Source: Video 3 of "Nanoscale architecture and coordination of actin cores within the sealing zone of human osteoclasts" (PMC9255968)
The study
The authors use super-resolution microscopy to examine the sealing zone, the actin-rich adhesion structure with which osteoclasts close off the area of bone they degrade. It is built of podosomes, each with an F-actin core, in a dense actin network.

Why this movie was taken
To follow F-actin in a small region of the sealing zone at high spatial and temporal resolution. A living osteoclast, derived from human blood monocytes and expressing LifeAct-GFP (labels F-actin), sits on a bovine bone slice; no drug treatment is mentioned. Left: random illumination microscopy (RIM) images, brighter meaning more F-actin. Right: rate of fluorescence change, made by subtracting successive images, then lightly smoothing in space and over three images; orange is a rise (read as local polymerization), blue a fall (depolymerization), black little change; colour scale +1 to -1 A.U./s. Images are 2.4 s apart, 0 to 160.8 s, reconstructed from overlapping raw data. Scale bar 5 µm.

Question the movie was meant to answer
How does F-actin content change over time at different places in the sealing zone, and how, if at all, are changes at different places related?

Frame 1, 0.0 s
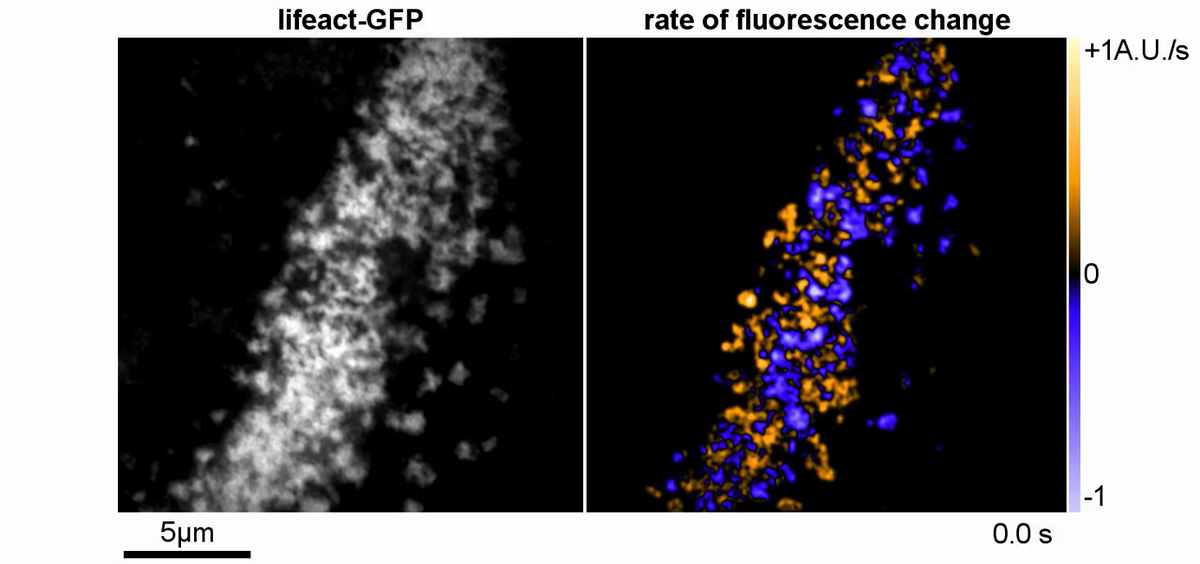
A human osteoclast is gripping bone through its sealing zone, the adhesive belt that encloses the area where acid and proteases are secreted. The belt is built from podosomes. In podosomes generally, an Arp2/3-nucleated F-actin core pushes on the substrate, while surrounding filaments carrying myosin II link it to integrin adhesions and to neighbouring cores. Cores persist only by constant turnover, so LifeAct-GFP intensity at each spot reflects the balance of filament assembly and loss. The movie asks whether podosomes shift this balance independently or in concert with their neighbours, and over what distance.

Here a stretch of belt roughly 4 µm wide is already assembled, its cores packed into an almost continuous F-actin meshwork, with more isolated actin clusters along one flank. The belt holds its form while its actin is in flux: sites gaining and losing F-actin lie side by side throughout it. Some gains and losses fill patches about 1 µm across, probably wider than one core, which hints that close neighbours change together; opposite signs in adjoining patches argue against belt-wide synchrony. One map cannot show oscillation, and core movement or vertical displacement could also alter the signal, so local polymerization remains an inference.

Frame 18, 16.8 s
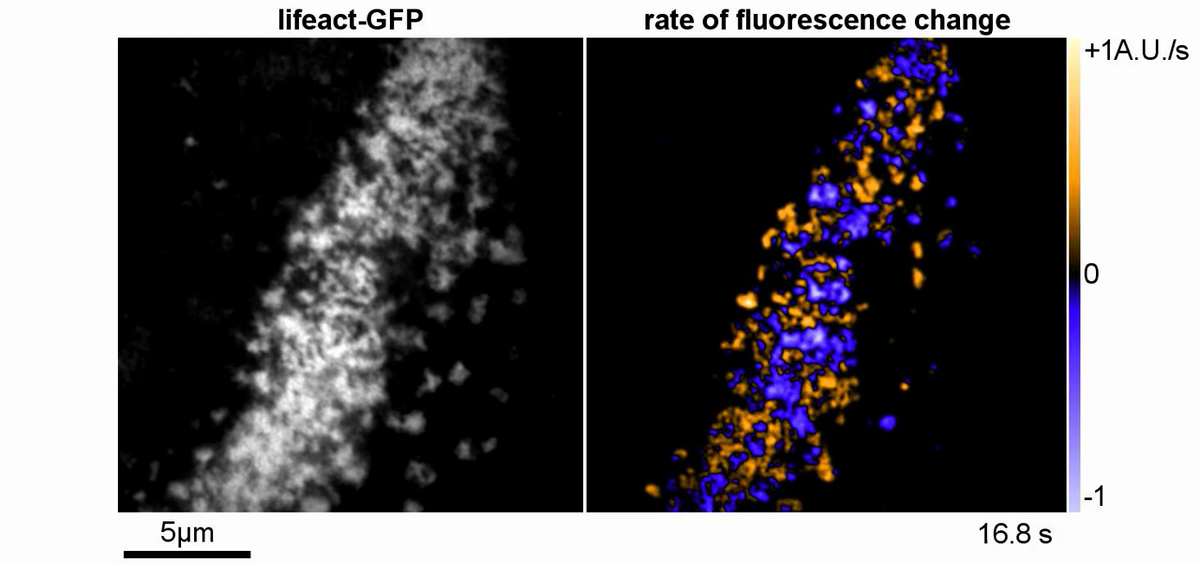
Podosomes in the middle of the belt lose F-actin over these 17 s: LifeAct falls by about 6-13% in several micrometre-sized patches there and by about 8% in one isolated cluster beside the belt, while a spot on the opposite edge brightens by about 20%. Net gain or loss at a site is therefore a sustained phase rather than rapid flicker. The LifeAct images have to carry this point, because each rate map matches the LifeAct change over the 24 s that follow its clock time. Maps 17 s apart share data, so persistence of sign between them is partly built in, and a switch in the map comes before the switch in F-actin.

In the maps, losing areas in the mid-belt become more continuous, and the mixed lower end shifts toward gain. Two small sites on the flank with the isolated clusters also move to gain, although one is still dimming in LifeAct, so its assembly is only about to begin. Close neighbours often share a sign, while regions a few micrometres apart differ. Shared tension through the actin linking cores, or local signalling, could couple them, but neither is visible. The belt's layout barely changes, which argues against large-scale movement; no full gain-loss cycle has appeared yet.

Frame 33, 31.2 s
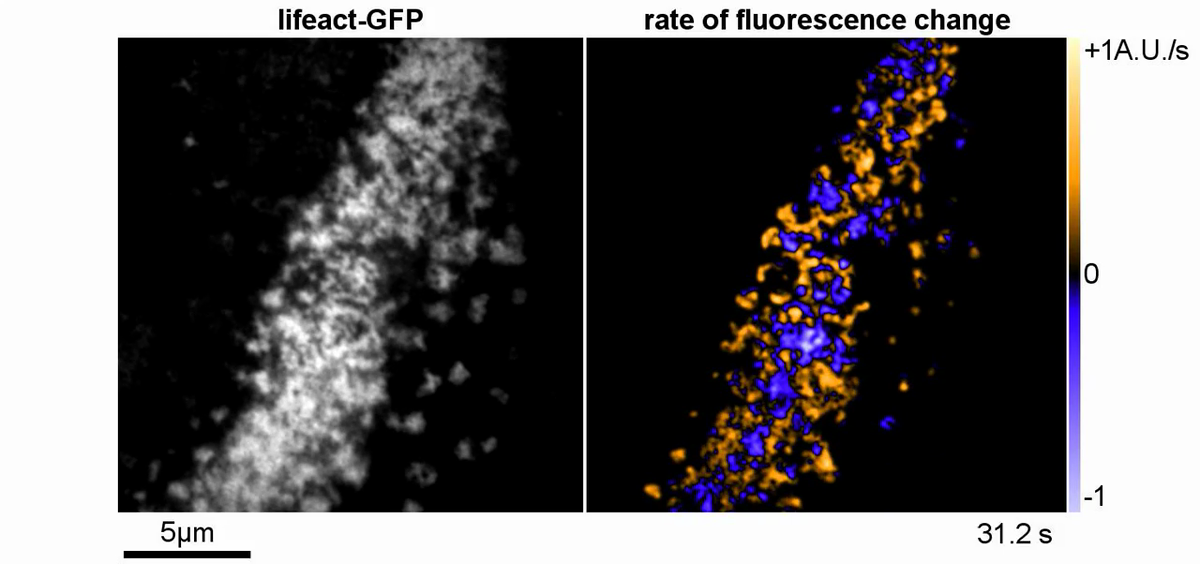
Podosomes in the middle of the belt are still losing F-actin, and in places the loss steepens. The upper of the large mid-belt patches gives up about a fifth of its LifeAct signal over these 14 s, faster than before, and the patch about 2 µm below loses close to a tenth, while the gaining group at that patch's flank brightens by about 10%. In the rate map, which looks over the next 24 s, the upper patch breaks up as gain spreads through and around it, but the lower patch keeps a strongly losing centre. The upper patch is thus nearing the end of its loss and the lower one is not, so the switch seems to be set locally. Farther down, one losing spot dwindles in the map as another, about 2 µm away, enlarges.

The isolated cluster loses another 12% of its LifeAct signal; only a weak crescent remains in the map, so its loss should slow soon. This suits slow fluctuation in the balance of assembly and disassembly. In dendritic cells, podosome actin oscillates over five to eight minutes [PMC10202956]; no site here has yet completed a cycle. The LifeAct pattern stays in place, so the belt keeps its architecture while its F-actin content is adjusted patch by patch. Neighbouring patches of opposite sign could reflect competition for actin or tension shifting between them, though chance is not excluded.

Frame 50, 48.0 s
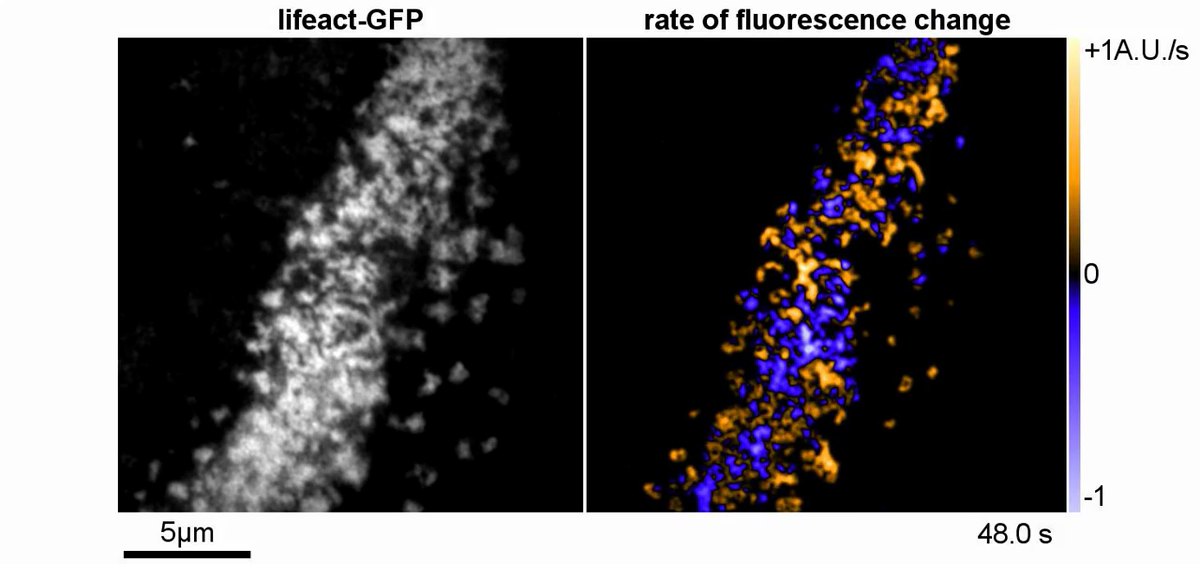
Podosomes in the middle of the belt keep losing F-actin while a group just above them begins to assemble. LifeAct at the core of the strongly losing patch falls by a further 7-14% over these 17 s. In the rate map this patch persists and, between about 43 and 48 s, spreads and nearly joins the losing patch below, making an irregular domain roughly 3-4 µm long. About 3 µm above its centre, a streak that had been dimming turns to gain near 36 s and is about 9% brighter by 48 s. The upper losing patch, higher still on the isolated-cluster side of the streak, stops dimming at about 46 s, so its loss phase ends some 45 s after the movie began.

From about 43 s most of the belt brightens slightly. The core of the losing patch dims against that rise, so a signal decline such as bleaching cannot explain it. Growth of the losing patch in the map suggests that neighbours may be recruited into the same phase, perhaps through tension in the linking actin or shared regulators, though independent switching remains possible. The isolated cluster has lost almost another fifth of its signal and is only now levelling off; weak gain in the map points to a coming reversal, not one already seen. The belt's layout still holds.

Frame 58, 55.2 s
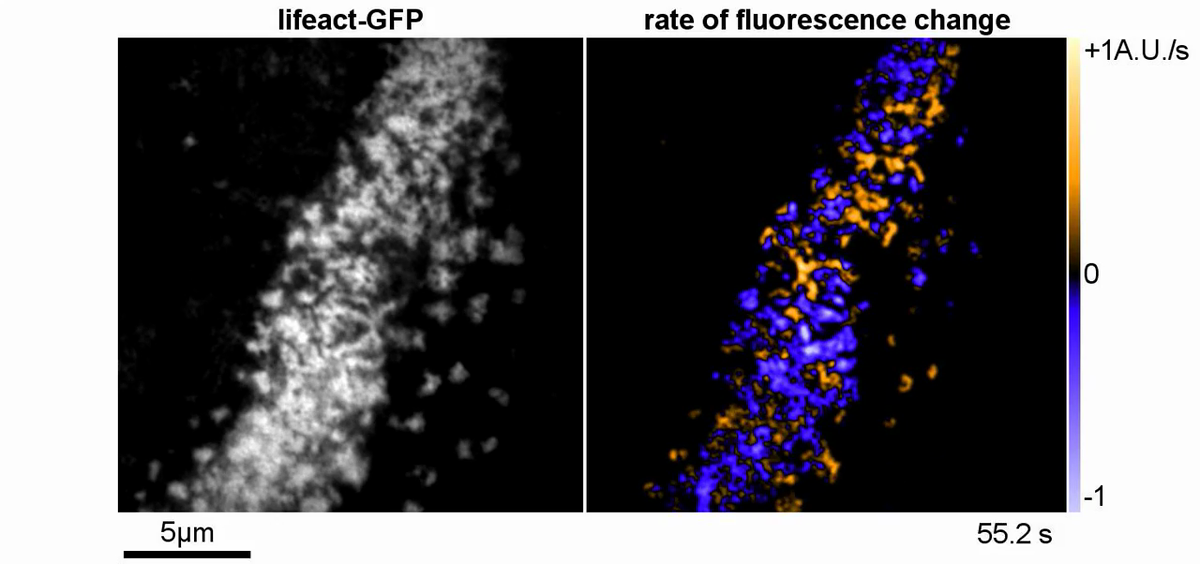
Podosomes at the core of the mid-belt lose F-actin steeply, with LifeAct there down about 10% in 7 s, while the belt as a whole is still brightening. Its mean signal has risen by about 4% since 40 s, in every section from end to end. Bleaching would do the opposite; a belt-wide pulse of assembly could, but dim areas outside the belt rise too, so a small optical change is not excluded.

In the rate map the two losing patches that had nearly joined are now continuous, making a domain about 4 µm long that reaches across most of the belt's width. Some of this sudden extension comes from the belt-wide rise leaving the map's 24 s window, so not all of it need be recruitment of neighbours. A spot on the outer edge that had gained since the start has stopped brightening and turns to loss in the map. The gaining group on the opposite side fades in the map, yet its LifeAct is still about 9% brighter than at 48 s; its assembly is set to slow, but its podosomes have not been drawn into loss.

The streak about 3 µm above brightens by about 15%, so the shared loss seems to stop at that boundary; tension could be redistributed between the two groups, but this is a guess. Two isolated clusters also gain.

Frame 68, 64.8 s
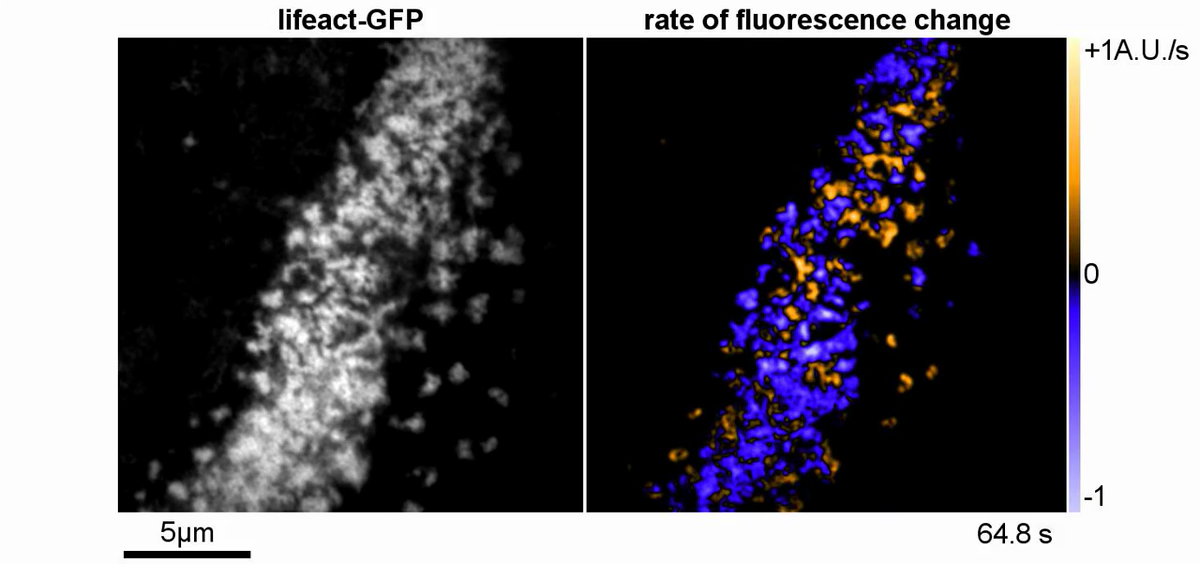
Podosomes across the mid-belt domain are losing F-actin together: LifeAct is falling over about nine-tenths of the domain's area, by roughly 10% at its core in these 10 s. In the rate map, loss also takes over the lower half of the belt, and the strip of weakly gaining sites that separated it from the mid-belt domain breaks up, most clearly by 65 s. LifeAct in that lower part has only stopped rising, so the loss there lies in the map's coming 24 s.

The belt-wide brightening has also levelled off, about 7% above the start. A small belt-wide downturn would make separate losing patches appear to merge, so this spread need not mean that neighbours recruit one another. The strongest loss stays where it was, so there is no travelling peak.

A small group at the domain's flank still gains, about 5% in LifeAct, and the streak above brightens by some 17% even though it thins in the map, so that boundary holds. Higher up, a gaining group persists and small clusters beside it move to gain. Local gains beside local losses, with belt signal at its highest so far, show that podosomes still differ in turnover and that bleaching is not driving the pattern.

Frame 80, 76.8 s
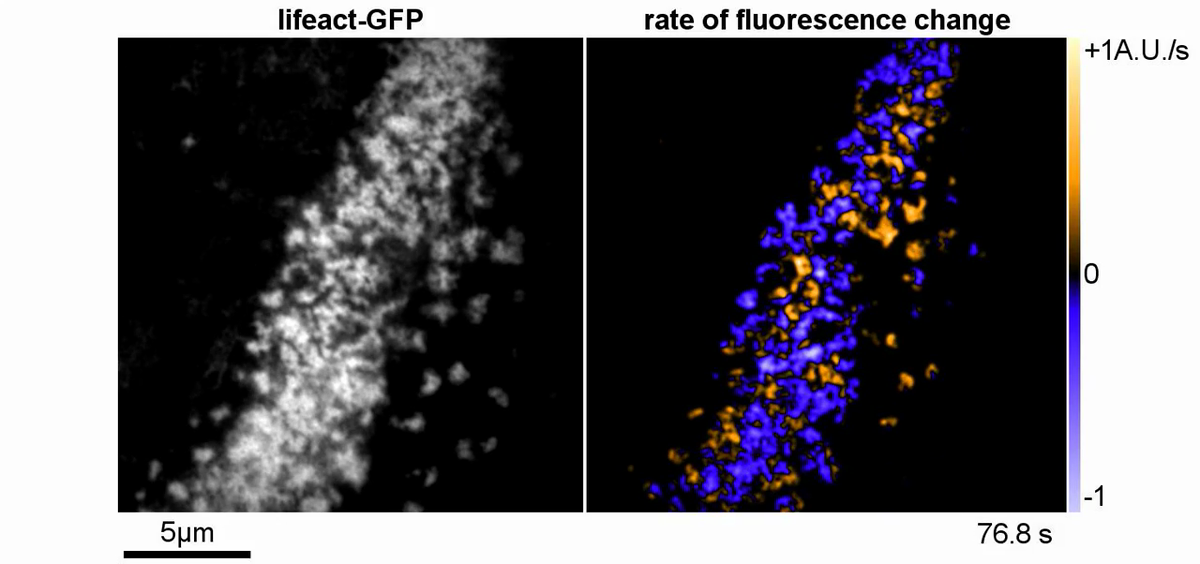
Podosomes throughout the mid-belt domain are now losing F-actin at once: LifeAct is falling over practically the whole of it, by about 10-20% at its core in these 12 s. The lower belt begins a much shallower decline of about 1%. This is the most uniform shared phase so far, and it stays bounded.

The rate map, looking over the next 24 s, suggests that the unison will not last. By about 72 s, small sites of gain reappear between the mid-belt domain and the losing podosomes below, and a weakly gaining patch on the edge away from the isolated clusters strengthens. Loss stays strongest in the middle of the domain, so its podosomes are not about to switch as a block. Coupling, if present, is probably short-range and imperfect, with each podosome's own assembly-disassembly balance also counting.

The streak above continues to assemble, about 7% brighter, and the gaining cluster higher up brightens by about 9%, while losing neighbours persist close by. Three isolated clusters beside the belt gain 6-11%. Opposite changes side by side, with fine detail equally sharp, make bleaching or focus drift a weak explanation. The belt's architecture remains steady.

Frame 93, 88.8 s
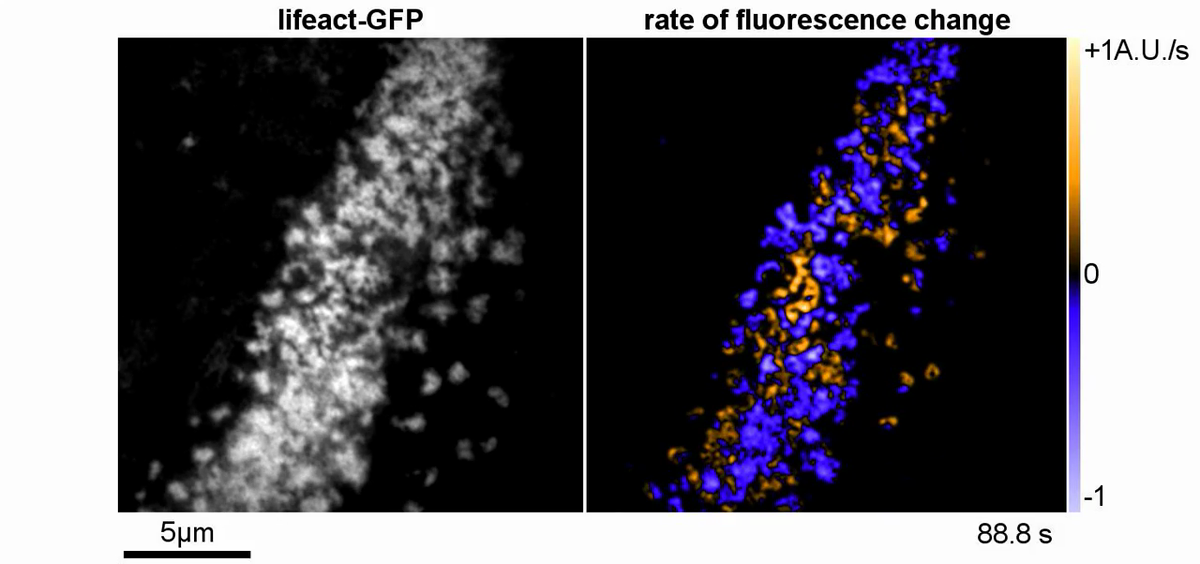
Podosomes about 3 µm above the middle of the loss domain are assembling as a connected group: along the streak LifeAct rises by about 8-9% over these 12 s, and in the rate map its fragments join into a curved band about 3 µm long. Podosomes within 1 µm on its flank turn to strong loss in the map, but in LifeAct they are only levelling off near their peak, so their loss is about to begin. Neighbours may thus share a phase along one path and part across another. Linking actin that couples some cores more tightly than others, or local competition for actin, could produce this. A small sideways shift of cores could also pair gain with loss, though the LifeAct pattern shows no clear displacement.

The mid-belt domain still loses F-actin over most of its area, by up to 20% at the fastest sites, while weak gain speckles its upper part in the map and its area of strongest loss shrinks. Podosomes farther down lose F-actin slowly in several groups. The gaining cluster higher up brightens by about 14%, although the map shows its gain waning as a losing patch expands beside it. Several isolated clusters gain about 4-12%, with no matching behaviour in the belt next to them.

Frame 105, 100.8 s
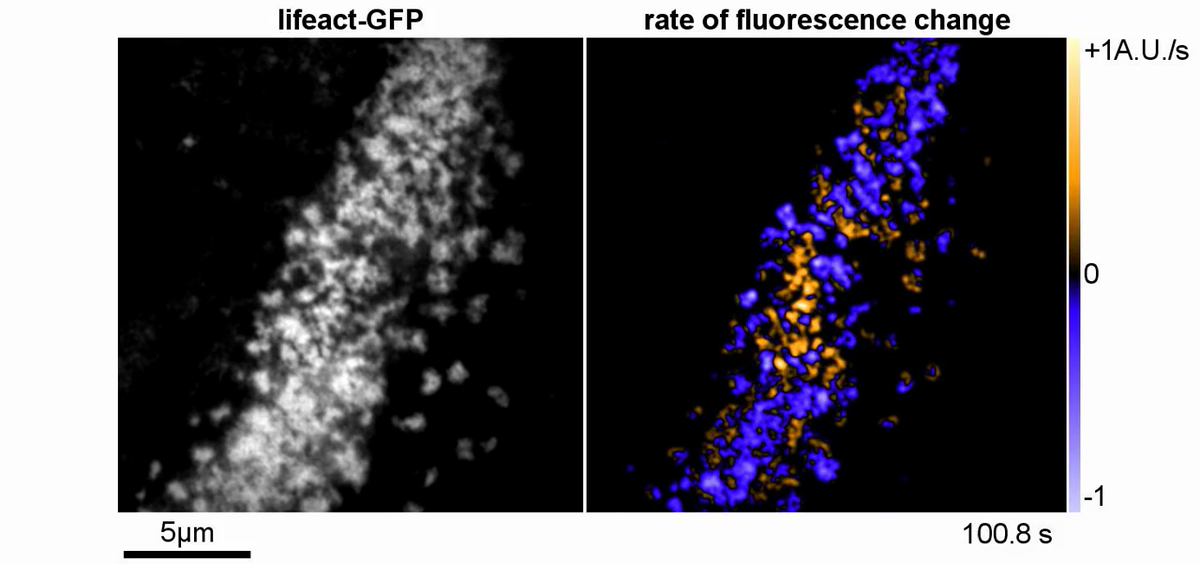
Podosomes in the upper part of the mid-belt loss domain are reaching the end of their loss. LifeAct bottoms out at about 96 s in several of them, while others close by still dim by 12-18% over these 12 s, so they turn at different times. The rate map, which looks ahead 24 s, already shows the curved band extending downward through fragments that strengthen and partly link, giving a gaining territory about 5-6 µm long, still dotted with losing sites. One of its strongest gains appears right beside the remnant of the domain's most intense loss. The upper end of the band stays in place, as recruitment at a margin would predict, although neighbours ending their loss independently could look similar.

The change is bounded. Podosomes farther down keep losing F-actin in the map as a continuous group, and the patch on the band's flank now dims in LifeAct by about 3-6%. Loss also becomes more continuous in the upper belt. Several isolated clusters still brighten by about 6-11%, but in the map some weaken or turn to loss, at the centre first while a gaining rim remains, so they are nearing a peak. If they do reverse, dense packing is not required for the switch, though slight focus drift could contribute to those rims.

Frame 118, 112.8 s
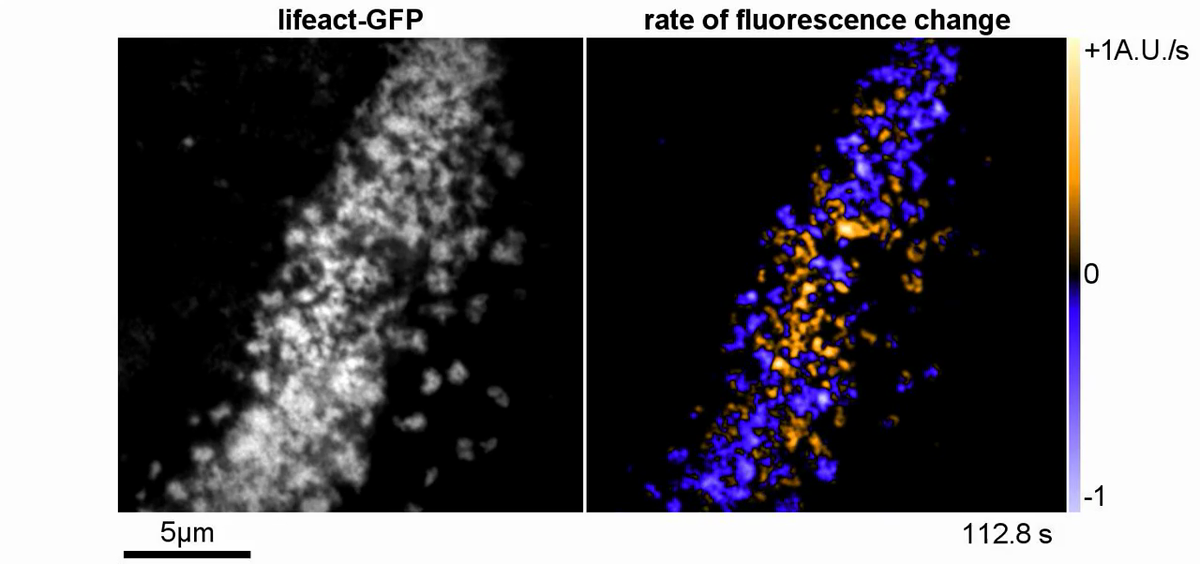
Podosomes are starting new assembly phases from several separate foci, not just at the edge of the existing gaining territory. At the lower margin of the upper-belt loss, LifeAct at a small site rises by about 10% over these 12 s, and by 110 s it is one of the strongest gains in the rate map, even as podosomes just above it keep losing F-actin. Within the old mid-belt domain, some sites also brighten by about 10% while others are only reaching their minimum. In the lower belt, another small site grows into a branched patch about 2 µm long in the map; its LifeAct has hardly changed yet, and a strip of podosomes between it and the mid-belt group dims by about 7%. Spread at a margin therefore cannot account for all recruitment; local triggering, perhaps followed by short-range coupling, fits better.

In the map the mid-belt territory persists but splits into smaller pieces, especially at its upper end, while gains near its lower end strengthen. The patch on its flank keeps losing F-actin, by about 6-11%.

The isolated clusters that had been gaining stop brightening or slow. One with a losing centre and gaining rim is now mostly losing in the map but only reaching its peak in LifeAct, so its reversal is just beginning; focus drift remains possible.

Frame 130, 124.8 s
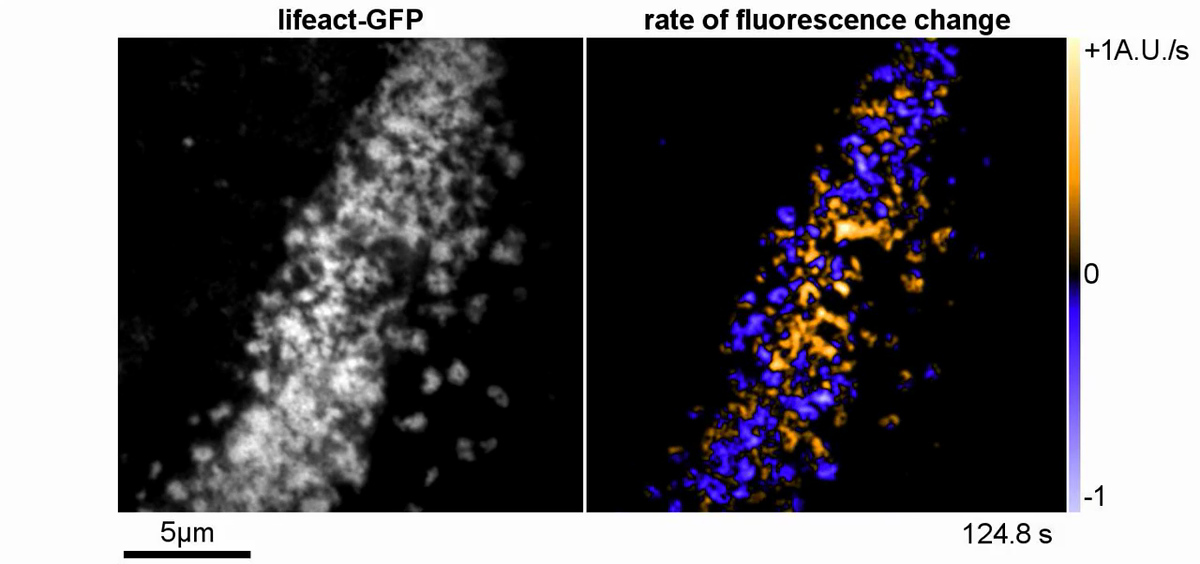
Podosomes in the upper belt are in the steepest part of their shared loss, with LifeAct at the most affected sites down 11-14% over these 12 s. In the rate map, however, the continuous losing region breaks up as small gaining sites appear or grow within it, and its strongest loss shrinks but holds its place, so the loss should ease piecemeal over the next 24 s. At its lower margin, the focus that began assembling around 100 s is about 15% brighter, and in the map it fills out sideways into a bar about 2 µm long. Podosomes along the bar brighten by only about 5%, as expected if they joined later. This fits local triggering followed by recruitment of close neighbours, though the bar extends mainly across the belt rather than into the losing podosomes above.

The patch on the mid-belt flank dims by another 8-12%, though its loss has dwindled to fragments in the map. Farther down, gaining sites link into a connected group about 3-4 µm long as mid-belt podosomes brighten, typically by 5-10%. The losing strip below drops by about 13% and still separates them from the lower-belt patch, whose gain is now visible in LifeAct. Coupling therefore probably remains short-range. The belt's outline and main features persist, so F-actin turns over within a stable belt.

